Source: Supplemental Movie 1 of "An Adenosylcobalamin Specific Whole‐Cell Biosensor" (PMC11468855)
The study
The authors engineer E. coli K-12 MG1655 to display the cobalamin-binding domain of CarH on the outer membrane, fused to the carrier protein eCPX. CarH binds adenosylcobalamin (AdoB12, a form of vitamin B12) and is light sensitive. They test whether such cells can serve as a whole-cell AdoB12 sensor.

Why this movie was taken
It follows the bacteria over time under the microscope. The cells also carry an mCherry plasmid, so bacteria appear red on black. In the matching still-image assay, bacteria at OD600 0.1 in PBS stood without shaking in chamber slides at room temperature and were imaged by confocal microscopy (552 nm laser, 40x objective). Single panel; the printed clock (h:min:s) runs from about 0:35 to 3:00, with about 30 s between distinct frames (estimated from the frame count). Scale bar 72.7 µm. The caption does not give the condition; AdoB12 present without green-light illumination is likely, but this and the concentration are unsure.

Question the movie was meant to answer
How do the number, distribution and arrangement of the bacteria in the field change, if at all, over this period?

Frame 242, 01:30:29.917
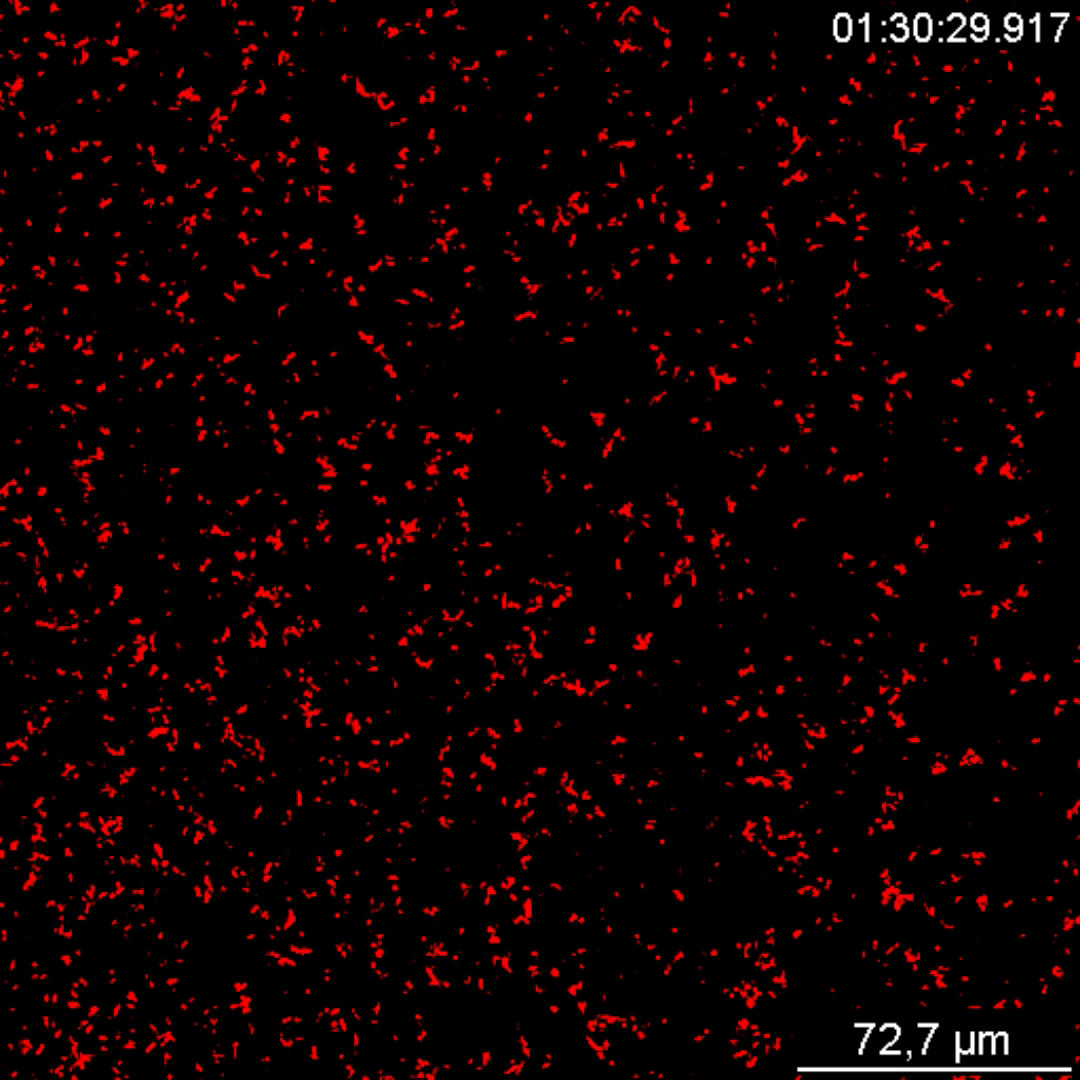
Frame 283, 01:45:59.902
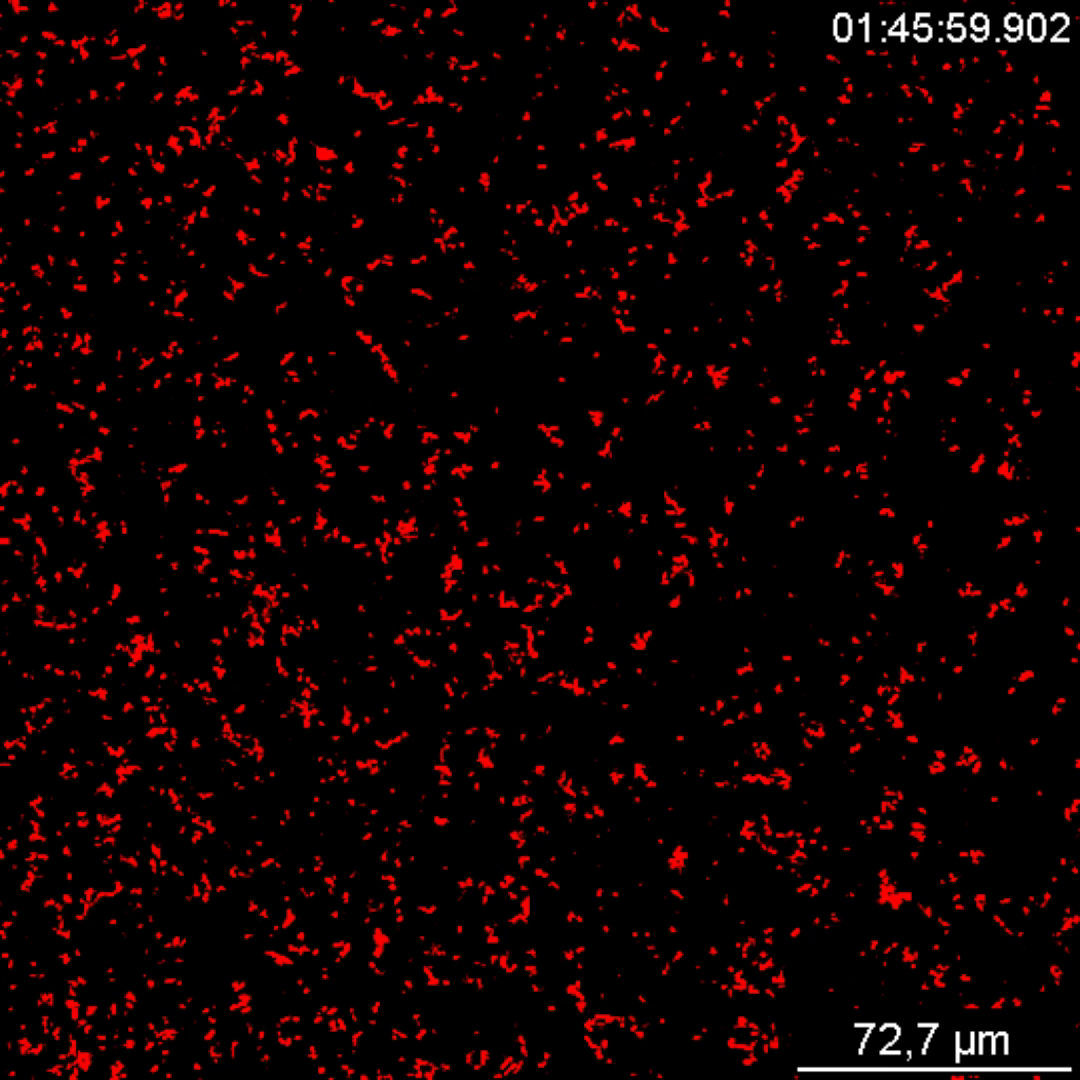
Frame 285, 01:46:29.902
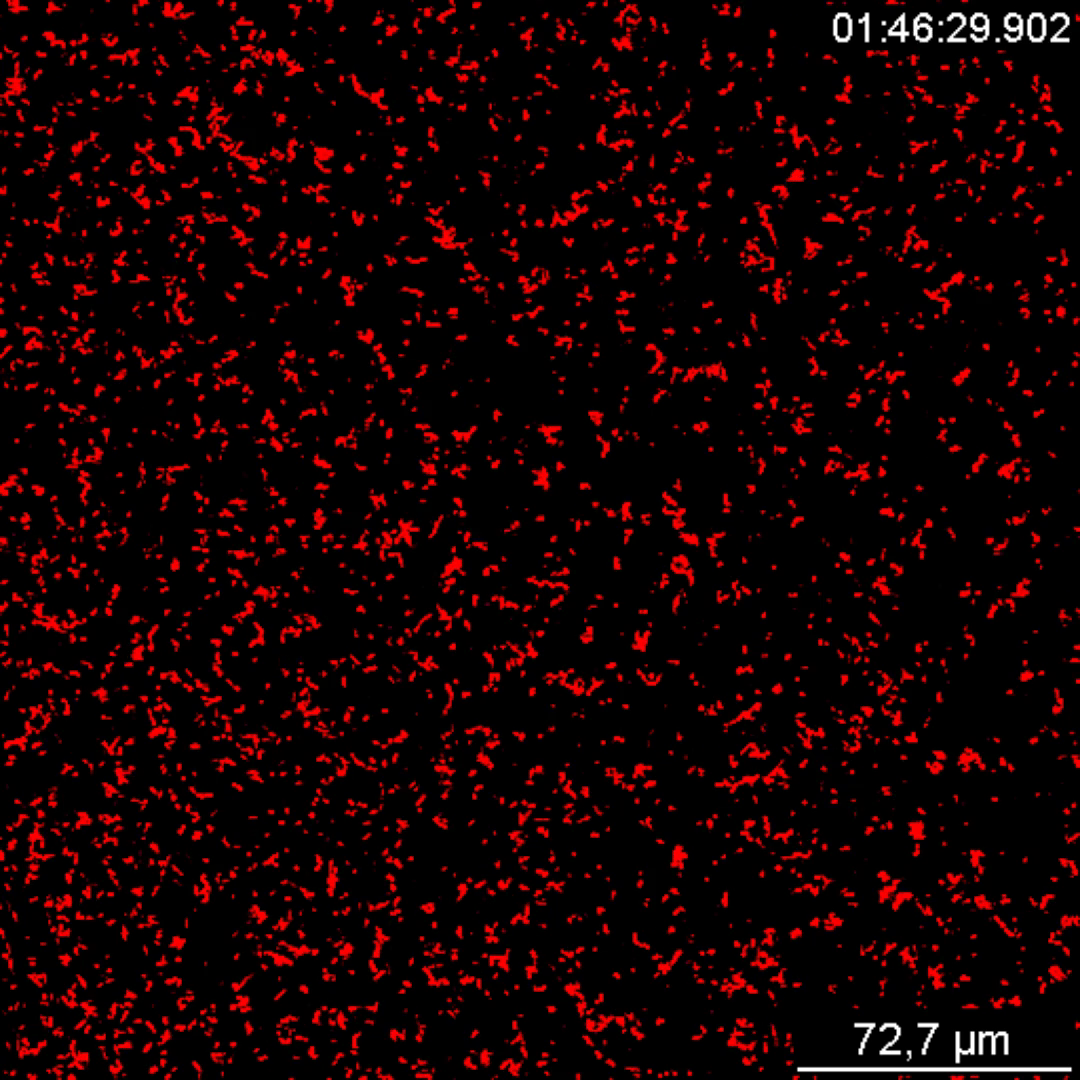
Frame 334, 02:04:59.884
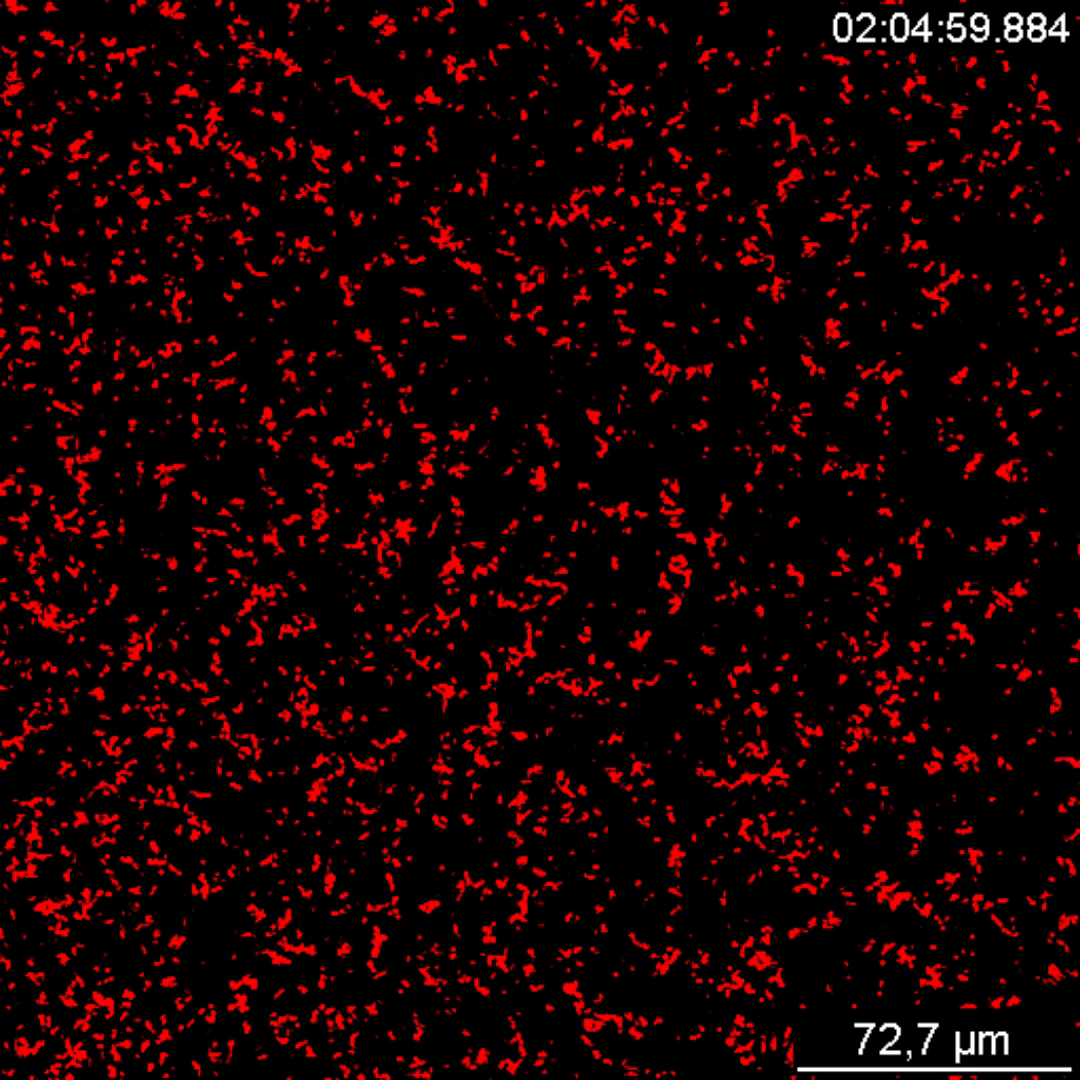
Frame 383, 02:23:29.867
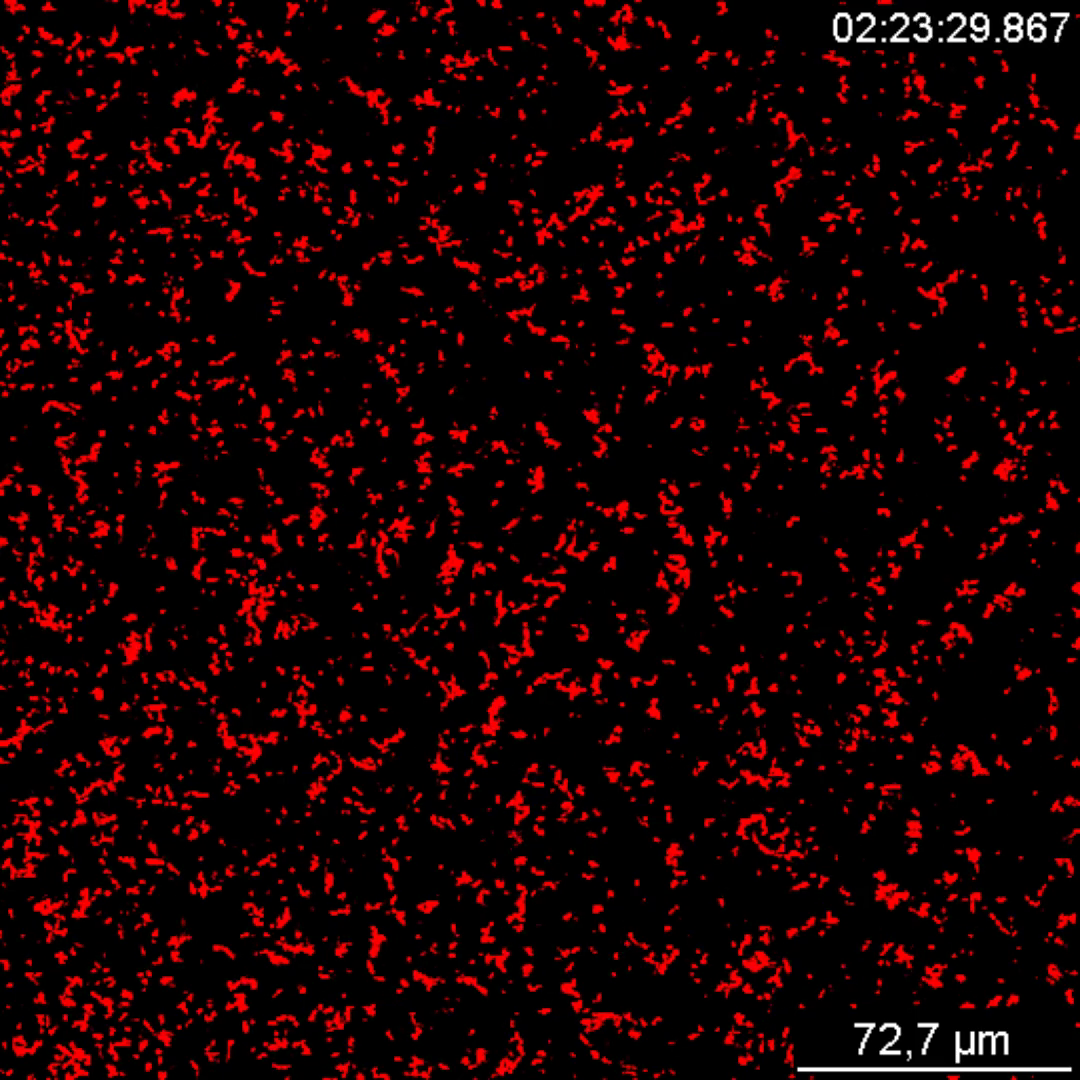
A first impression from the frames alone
Groups that shrink at the focus jump seem to return at the same spots, so part of the later coarsening may be focal drift. Seen in the frames: in the close-ups before the jump (frames 259-283) several thick groups stand out. At frame 285 many are thinner or hidden among newly visible rods. By about frames 326-392 thick groups stand again at nearly the same places, with similar general outlines, while small isolated cells become fewer. The notes read the post-jump rise in large clusters as real growth. Inference: if the focal plane was reset toward the glass at frame 285 and then drifted upward again, it would drop glass-bound single cells and bring back the upper parts of tall aggregates. That would look like coarsening with constant cell area. It would also mean that aggregates stand above the glass and single cells lie on it. My match between sites is by eye, and new cells landing on the same resident groups could look alike.

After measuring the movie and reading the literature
Focus drift probably inflates clumping in this movie
After a sudden focus change at 1 h 46 min in this one movie, 58 of 158 patches of bacteria that had vanished slowly reappear in place, so part of the later apparent clumping is probably the microscope drifting back toward its earlier plane, while real settling and clumping also continue.

These E. coli settle in a still chamber and stick together when adenosylcobalamin links CarH domains on neighbouring cells. The movie seems to show scattered cells becoming thick groups. The reader suspected that part of this, after the abrupt change at frame 285, is the microscope sliding back to an earlier plane. That is probably right for parts of clumps; for the loss of single cells it is not established. This is one movie with one jump and no depth data.

Results against the idea come first. Without correcting sideways creep, similarity to the pre-jump frame only falls. Only one of three named groups cleanly shrinks and returns; the left-edge group grew at the jump. Newly revealed single cells do fade while matched older cells persist (236 pairs), but newly seen cells vanish even faster in stretches without a jump. Single-cell loss may therefore be ordinary turnover. At the jump the loss is more gradual, which only suggests defocus.

What holds is the return of what vanished. Of 158 patches visible at 283 and clear of any signal at 285, 1 is back at 297, 20 at 321 and 58 at the end. Three pairs of frames without a jump give 11 of 177, 12 of 259 and 12 of 187, and two other thresholds agree. After correcting about 6 px of creep, similarity to frame 283 rises from 0.698 to 0.720 by frame 321, a small rise seen in 67 of 94 tiles. The last frame is slightly more like 283 than 285, though only in 54 of 94 tiles. No control pair behaves so. The jump itself has only 0.2 px sideways shift, which fits a focus step.

Drift is not the whole story. By the paper's 25 square micrometre rule the aggregation ratio rises from 0.054 to 0.210; removing returned material leaves 0.149, against 0.190 for as many new pixels. Perhaps a quarter to two fifths of the rise depends on returned material, a coarse figure. About half of final cluster area is new in position, so deposition and clumping continue.

Which way the plane moved, how tall the clumps are and whether single cells lie on the glass are untested.

The paper uses the movie to show aggregation within 3 h, without mention of refocusing. By eye, Figure S2a is a crop of this field with its 1 h and 2 h panels either side of the jump; at 2 h the central group is a dim haze that the movie's display hides. The dose and green-light endpoints are separate experiments, not tested here. Focal drift is well known: a technical caution, not new biology.

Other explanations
(1) Real AdoB12-driven deposition and clumping alone, new cells landing on resident groups: about 12% as sole cause, near certain as co-cause. For: about half of final cluster area is new, area keeps growing. Against: does not predict return of patches clear of any 285 signal at 37% against 5-6% in no-jump pairs. 
(2) Turnover of loosely held single cells (detaching or joining clumps): a strong rival for the fall in single cells, since newly seen cells also vanish in no-jump pairs. I cannot say how much of the fall is drift. It does not explain returning clump parts.
(3) A physical disturbance at 285 that bent tall clump parts out of view and let them relax back: about 3%; sideways shift at the jump is only 0.2 px. Not excluded without z-data.
(4) Bleaching or display scaling: <3%; matched older cells keep 70-80% brightness late on and lit area rises. Hard clipping probably amplifies small focus changes (inference).
(5) Sideways creep or video compression: registration strengthens the effect. Repeats and 12-frame refreshes exist; no-jump pairs show their weak recurrence.

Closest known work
Nearest opened: PMC5943362 (passages), yeast time-lapse; states that thermal drift and cell motion in 3D mean no single plane serves a whole experiment, and corrects up to 40 um drift. Same: slow focal drift as a known problem. Different: no bacterial clumping, no false coarsening measured. 
PMC11187914 (passages): E. coli with photoswitchable adhesins, 8-well slides, area-threshold aggregation ratio; cells sediment quickly and 'only the bottom layer is imaged'. Same: single-layer imaging and metric. Different: adhesin, 2 h endpoint, no drift test. 
PMC11468855 (source, read): same movie, drift not reported. 
PMC10953376, PMC9028424, PMC11355451: openings only. 
What is left as new: only the note that this movie, and probably Fig S2a, contains an unmentioned focus jump followed by probable drift. My searches found no paper on drift inflating an agglutination ratio; this was not exhaustive.

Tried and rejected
Unregistered correlation: no rise, the reader's refuting result; explained by sideways creep. First 6-frame registration caught only about 2 of 6 px in one axis and was replaced. Selective fading of newly revealed cells, which I first held as a main proof, failed its no-jump control and is now suggestive only. Rise of partial correlation alone: no-jump pairs also reach 0.27-0.30 early, then fall to 0.09-0.15, against 0.37 falling to 0.29 at the jump, so the early rise is not specific. Cell shape as a clue to drift direction: no difference (eccentricity 0.79 v 0.78). Numerical overlay of Fig S2a: figure not available to scripts.

